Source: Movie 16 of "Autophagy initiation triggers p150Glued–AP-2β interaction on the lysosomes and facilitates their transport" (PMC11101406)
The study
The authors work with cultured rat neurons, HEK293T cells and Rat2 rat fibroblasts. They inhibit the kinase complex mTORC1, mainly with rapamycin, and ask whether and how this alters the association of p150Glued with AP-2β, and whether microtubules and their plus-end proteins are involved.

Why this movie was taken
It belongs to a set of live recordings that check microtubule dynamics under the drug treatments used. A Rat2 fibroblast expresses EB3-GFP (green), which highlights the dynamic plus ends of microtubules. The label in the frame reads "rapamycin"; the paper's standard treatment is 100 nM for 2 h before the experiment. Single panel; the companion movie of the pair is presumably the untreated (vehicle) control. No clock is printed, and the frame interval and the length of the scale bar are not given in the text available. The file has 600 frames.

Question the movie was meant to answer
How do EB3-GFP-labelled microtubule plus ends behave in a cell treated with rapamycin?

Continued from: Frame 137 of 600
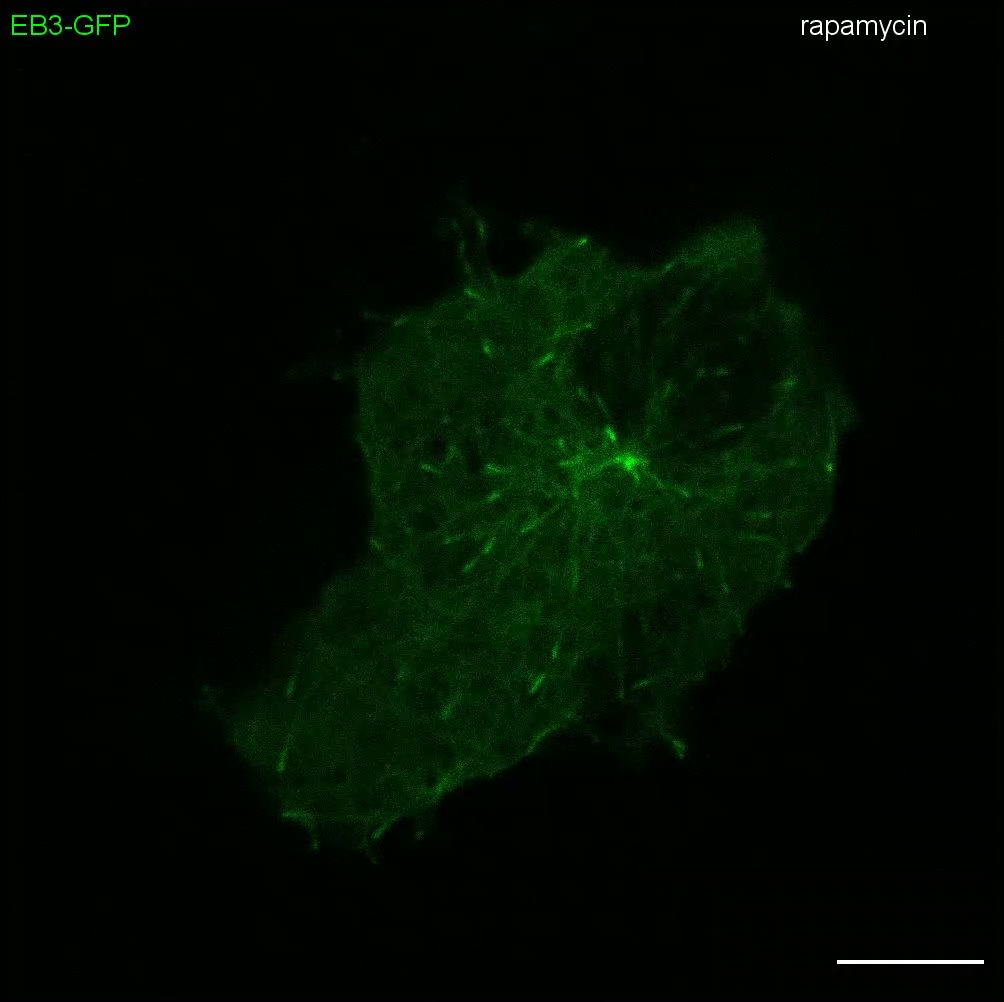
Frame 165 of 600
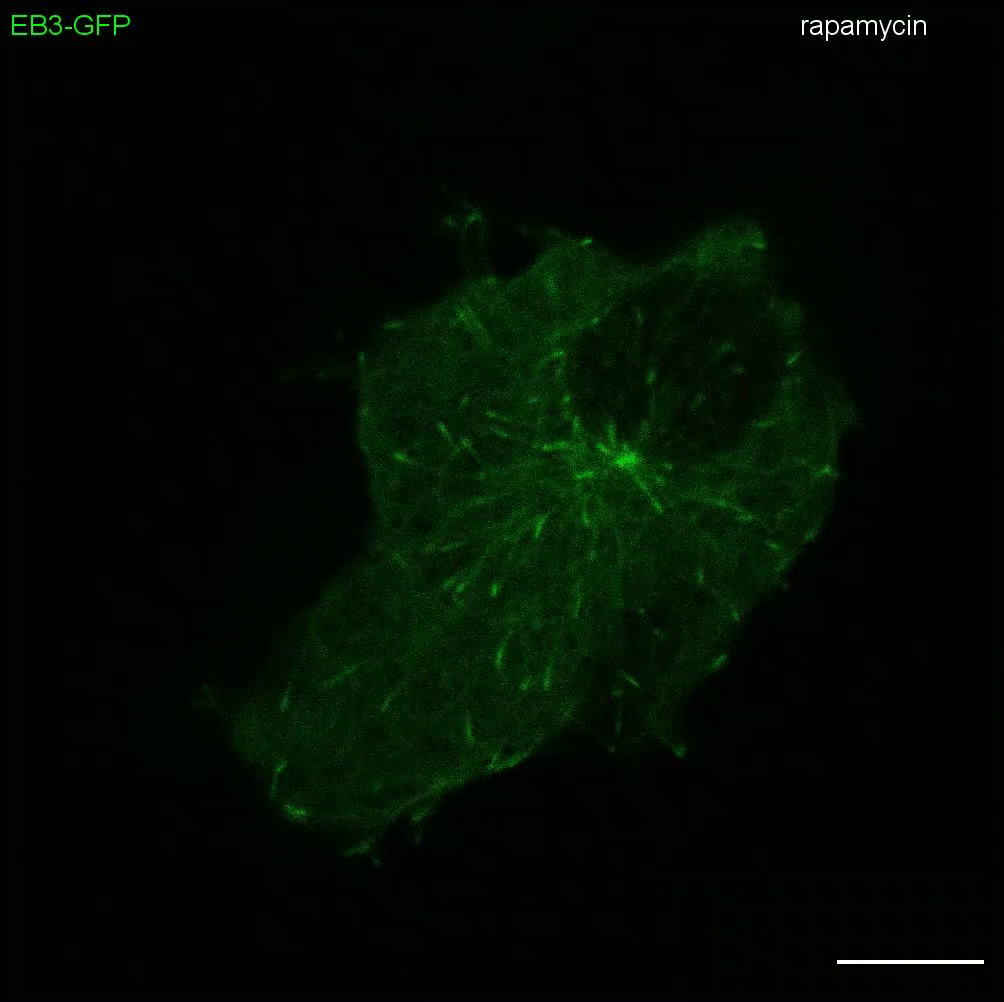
The fibroblast's growing ends now reach its lower lobe and margins in larger numbers while the centrosome starts another set. The clearest example is one microtubule: a short EB3 rod emerges from the centrosome toward the lower right and lengthens steadily while its inner end stays at the focus. This is the cleanest evidence yet for growth from the centrosome, although regrowth of a shortened polymer would look alike. The continuous signal suggests a long EB3-binding region or overlapping ends.

The previously sparse lower left cytoplasm gains several comets, and two near-parallel ends creep toward the lower margin. Growth has also returned along the lower right edge, so the earlier fading there was turnover. Beside the notch, EB3 shifts to the protrusion's tip, supporting microtubule entry.

In the upper left lobe, a comet moves outward, resolves into two parallel streaks and dims, probably as neighbouring microtubules slow or pause. Growth under rapamycin remains vigorous, but still uncompared with the control.

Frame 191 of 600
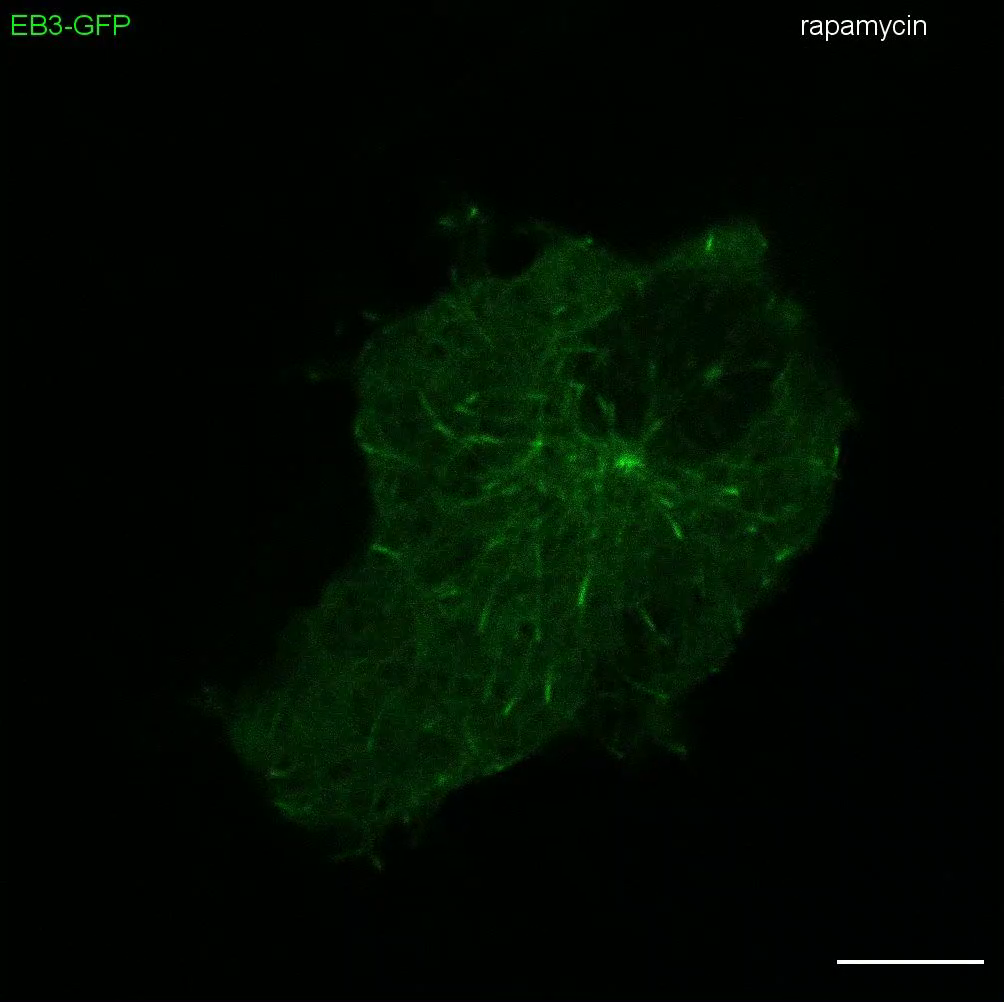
The microtubule that emerged from the centrosome is now a freely growing polymer. Its tip keeps moving toward the lower right while EB3 dims behind it, so the rod becomes a short comet separate from the focus. This fits the youngest lattice losing its EB3-binding state as GTP is hydrolysed, with other ends following close behind. Below the centrosome, another end advances and its EB3 streak lengthens, suggesting faster growth or slower lattice maturation.

In the upper left lobe, one end curves outward and another reaches the left margin, where it dims, probably on pausing or catastrophe. A bright spot appears left of the centrosome and then stays put while streaks pass through it. Crossing microtubules are likely; a Golgi nucleation site is possible but unmarked.

Many caps in the lower left lobe and along its border fade, while a new comet appears in the upper right lobe beyond the nucleus. Growth under rapamycin is thus redistributed rather than stopped, though a slight focus shift could contribute to the fading.

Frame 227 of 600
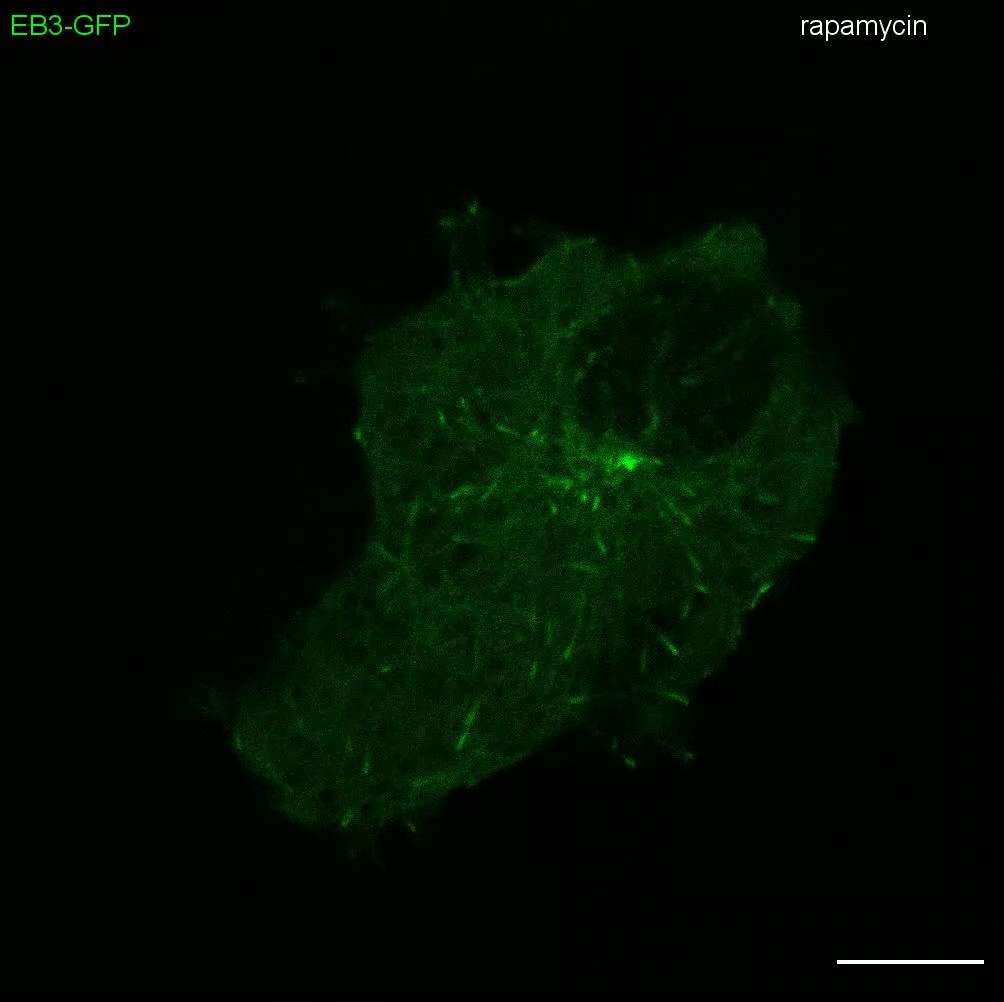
The fibroblast's centrosomal region sends another group of growing ends toward the lower left cytoplasm. Short EB3 comets collect on that side and then spread apart around a compact core. They are stubby, as expected for young microtubules with little lattice behind their tips, though slower growth or steep tilt could shorten them too.

To the lower right, the end that left the centrosome earlier keeps growing on its own track, at roughly twice the rate typical of ends in this cell. Around frame 205 it dims, and by about frame 217 a bright tip moves on from the same point; one microtubule pausing and restarting is the simplest reading, though a replacement cannot be excluded. Further ends leave the centrosome behind it on the same track and stall partway, so the long streak is a leader with followers. Farther right, another end advances to the margin and slows there, consistent with cortical resistance.

Over the nucleus, several comets appear, two running nearly parallel, then fade. The bright spot left of the centrosome dissolves into passing streaks, favouring crossing microtubules over a fixed Golgi site. A long comet in the lower lobe shows that growth continues there under rapamycin.

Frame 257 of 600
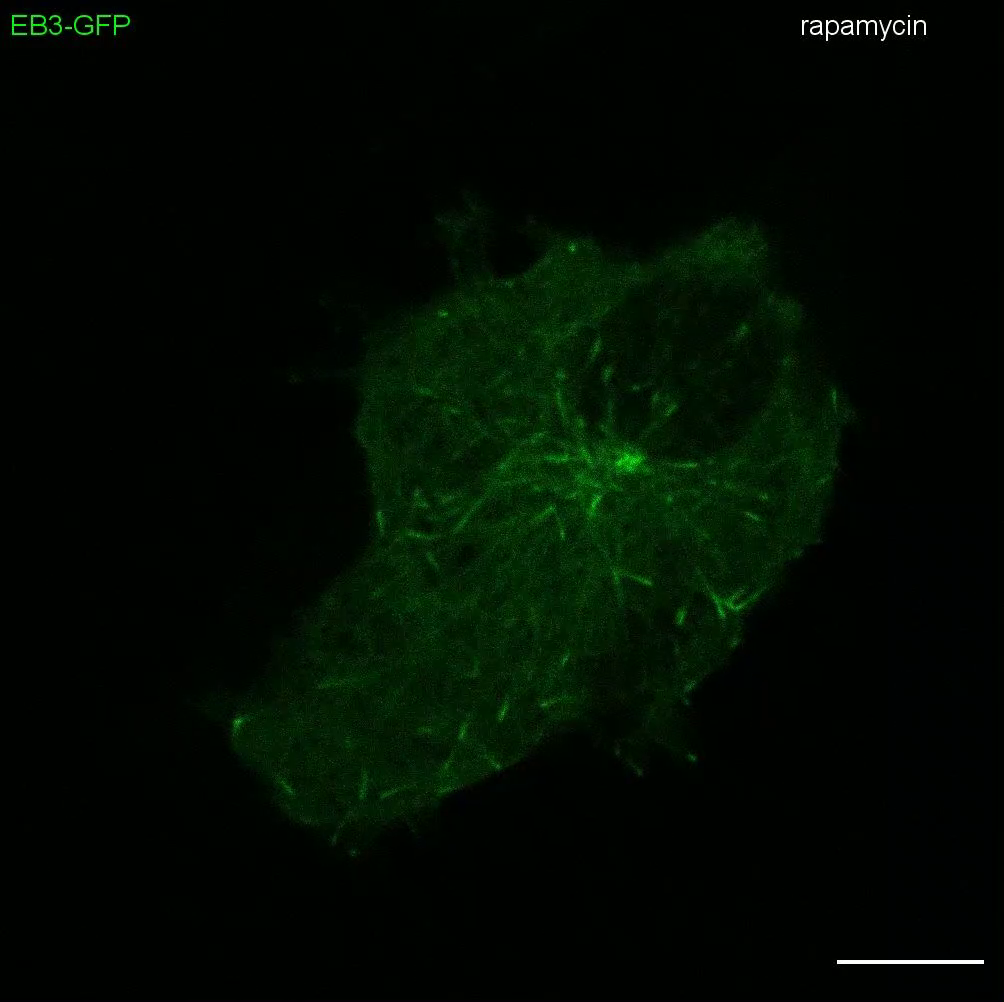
The fibroblast's young ends are maturing into a radial array. The stubby EB3 comets left of and below the centrosome lengthen into streaks that fan toward the left margin, as expected if these ends have settled into faster growth and carry a longer EB3-binding region, though overlapping neighbours could add length. The centrosomal focus stays bright but becomes broader and rougher, and several short comets spread over the nucleus, so seeding probably continues.

Below the centrosome, two microtubules cross. One end has been creeping sideways toward the right margin while another grows outward from the centrosome; their comets touch and briefly look like a single sharply bent end, and then the sideways comet moves on. Neither needs to have been deflected, so apparent sharp turns in this crowded array can be chance crossings.

To the lower right, the fast end that came from the centrosome now nears the border, where it meets a border comet and the two form a V. It has grown almost the whole way from cell centre to margin. A long comet in the lower lobe fades near the edge, and others appear there. Growth and turnover persist under rapamycin.

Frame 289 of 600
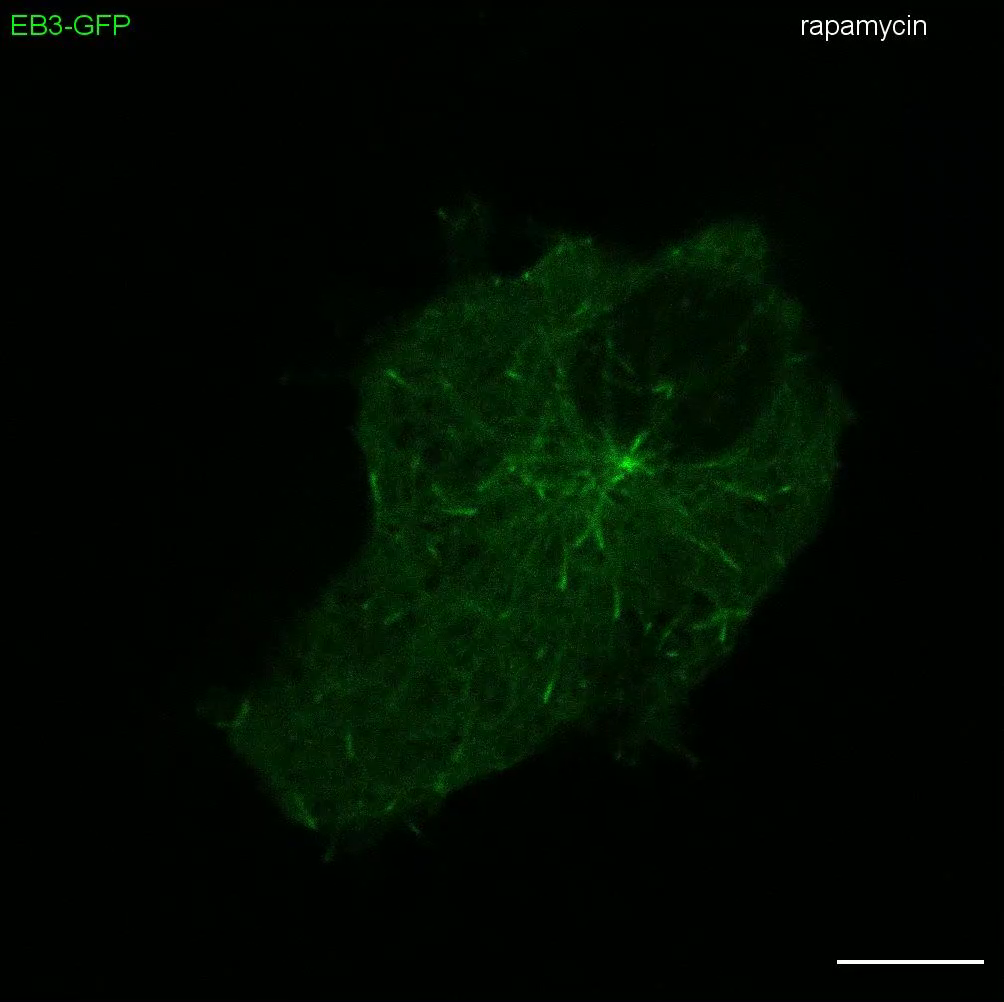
The fibroblast's centrosomal region pushes its newest ends toward the lower cytoplasm while its core becomes a compact star. Below the focus, one thick EB3 streak lengthens and then splits into two ends diverging like an inverted V. They probably grew along a shared path and then separated, although branching nucleation would look similar. Beside them, several ends advance outward at a fairly even pace. The outward end of the crossing pair continues on its heading while the sideways comet fades, as expected for two independent microtubules.

At the lower right border, the V collapses into a bright knot. From it, one end grows back into the cytoplasm and another turns down along the margin. The border may have deflected growing ends, or these may be other microtubules passing through the same spot; either way, ends at the cortex do not all stop there.

Comets over the nucleus are briefly numerous, then thin out, leaving faint filaments and a small curl, consistent with pausing, catastrophe or loss of focus. At the lower left, one end slides along the border and stalls. Many bright caps in the lower lobe fade, so growth under rapamycin is currently concentrated nearer the centrosome.

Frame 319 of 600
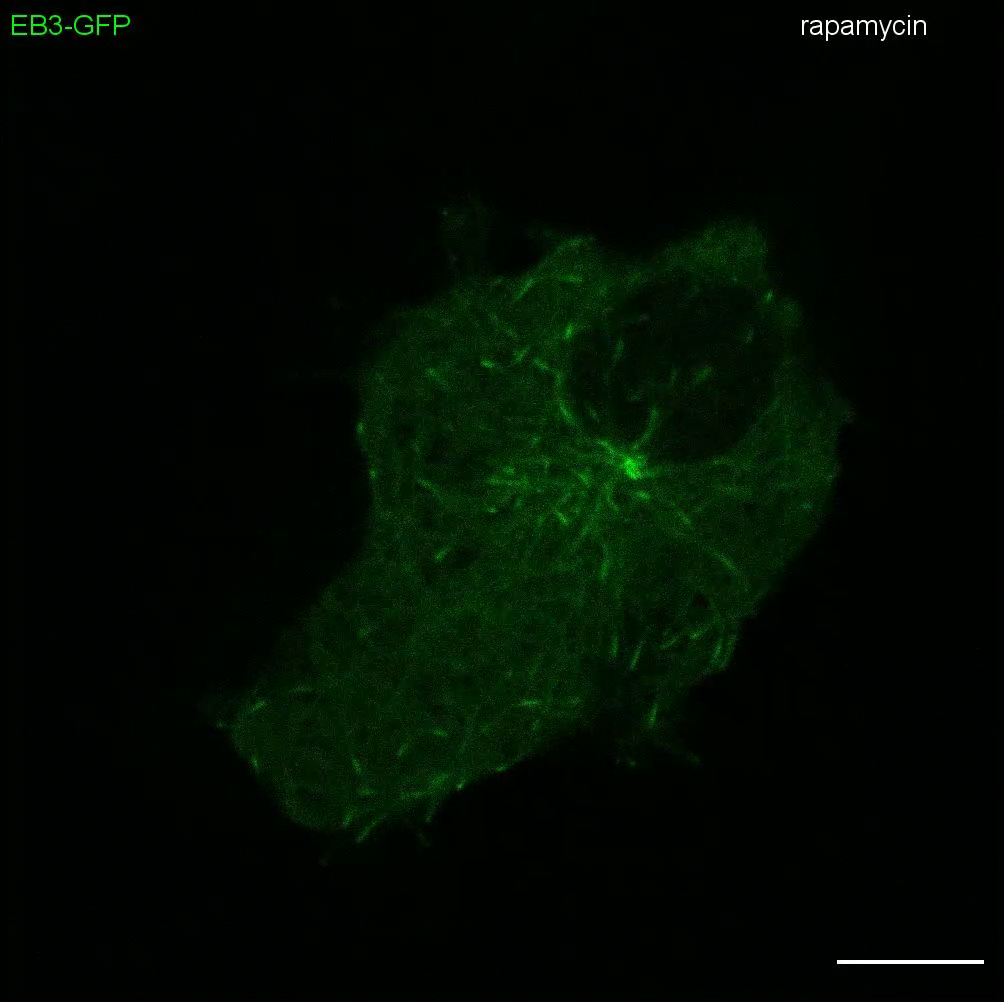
The fibroblast shifts its growth again, toward the nuclear flank, the upper left lobe and the lower lobe. EB3 comets left of the centrosome scatter into many short ends, while others collect between the nucleus and the notch. A streak lengthens along the near edge of the nucleus, suggesting microtubules bend around the nucleus there as well as pass over or under it.

Growth is slow or lost elsewhere. Below the centrosome, one arm of the inverted V fades and the other barely advances, while an end farther out only creeps forward. The two comets heading for the right border disappear, consistent with catastrophe or pausing.

At the lower right margin, the end that had turned back from the border moves farther into the cytoplasm, and several new ends line up nearly parallel beside the edge. The border therefore redirects or replaces ends instead of holding them. A comet enters the nearby protrusion, and the lower lobe, recently depleted of bright caps, regains many, so its fading was turnover rather than lasting loss of growth under rapamycin.

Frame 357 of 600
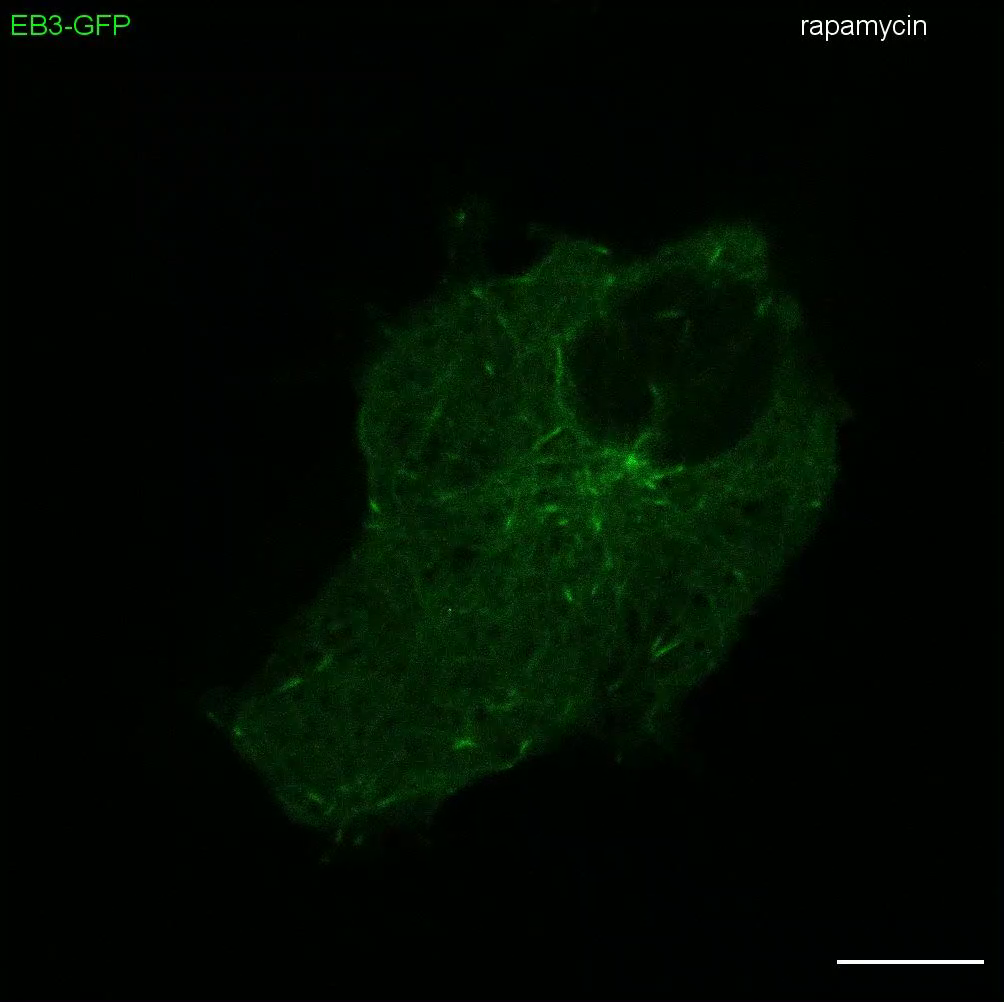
The fibroblast's centrosomal region releases more growing ends, mainly into the cytoplasm left of and below the focus. EB3 comets first crowd there, then lengthen into near-parallel streaks that move outward and dim, leaving shorter ends farther out. Several stubby comets appear on the focus's opposite side, so seeding probably continues in more than one direction.

The bright end beside the nucleus creeps at first, then speeds up toward the nucleus's upper side while its trail persists. Because one tip can be followed along the curve, a microtubule bending around the nucleus is the simplest reading. Other ends then appear beside it.

Not all growth is outward. Along the lower left border, one end grows from the cell's tip back toward the cell body and then stalls, so this microtubule has probably curved around inside the margin or started away from the centrosome. At the lower right, two ends advance toward the margin and fade, as does the border group; a fresh pair then forms a V farther inside, with its ends heading away from the right border. Comets over the nucleus and along the lower border thin out, consistent with pausing or catastrophe, while one appears in the upper right lobe. Growth under rapamycin still shifts between regions.

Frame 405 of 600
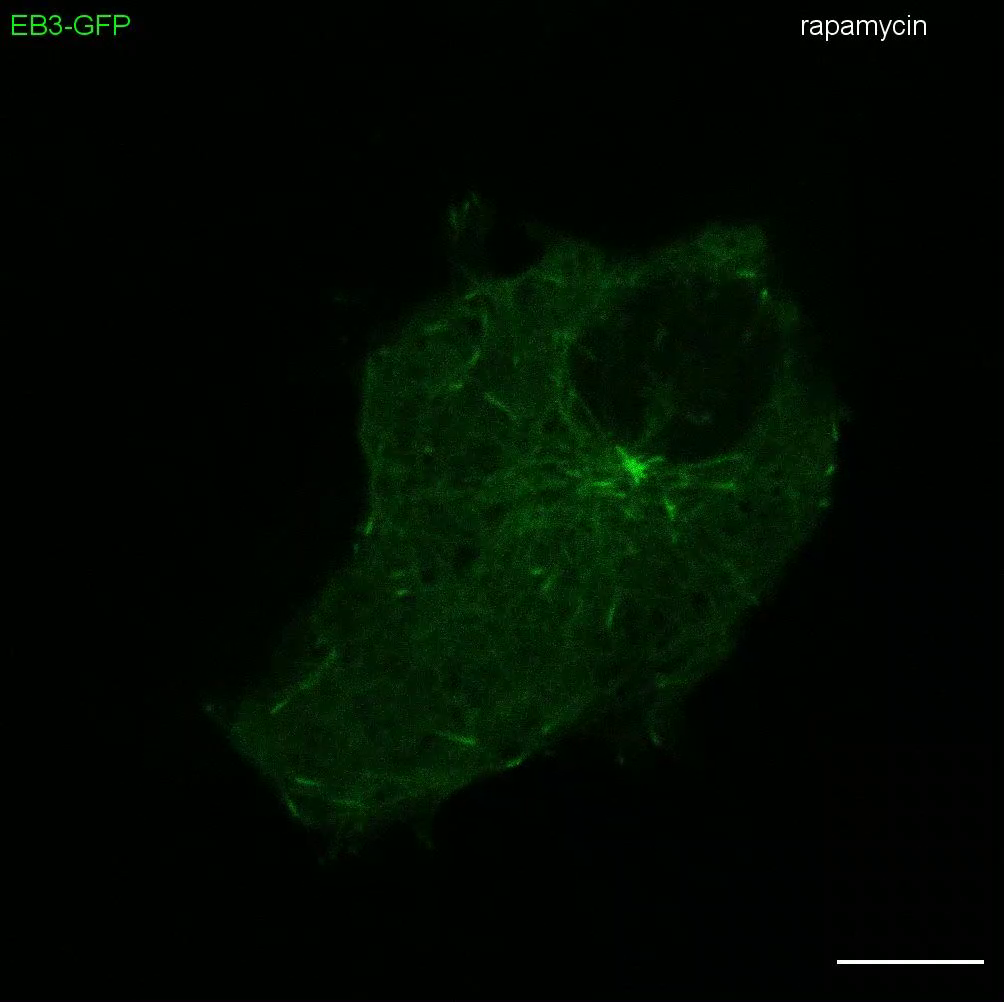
The fibroblast's last group of growing ends disperses, and its centrosomal region brightens by about a tenth relative to the cytoplasm as EB3 gathers there again. Comets left of and below the focus first crowd together, then spread and dim into faint filaments, while the focus becomes a compact star. The star probably marks many short new ends, though overlapping ends or a slight focus change could also brighten it.

Along the nucleus's lower edge, one end grows rightward from the centrosome at a fairly steady pace, somewhat above the usual rate in this cell, and keeps its bright cap throughout. A second, nearly parallel streak follows beneath it. Sustained EB3 on an advancing tip is what uninterrupted tubulin addition predicts.

On the nucleus's left flank, the first end reaches the upper side of the nucleus, and later ends run beside its trail before the signal fades. That edge probably becomes a shared path for several microtubules. Comets over the nucleus also thin. Several ends now occupy the thin protrusion beside the notch, and caps reappear along the right border, showing renewed peripheral growth under rapamycin.

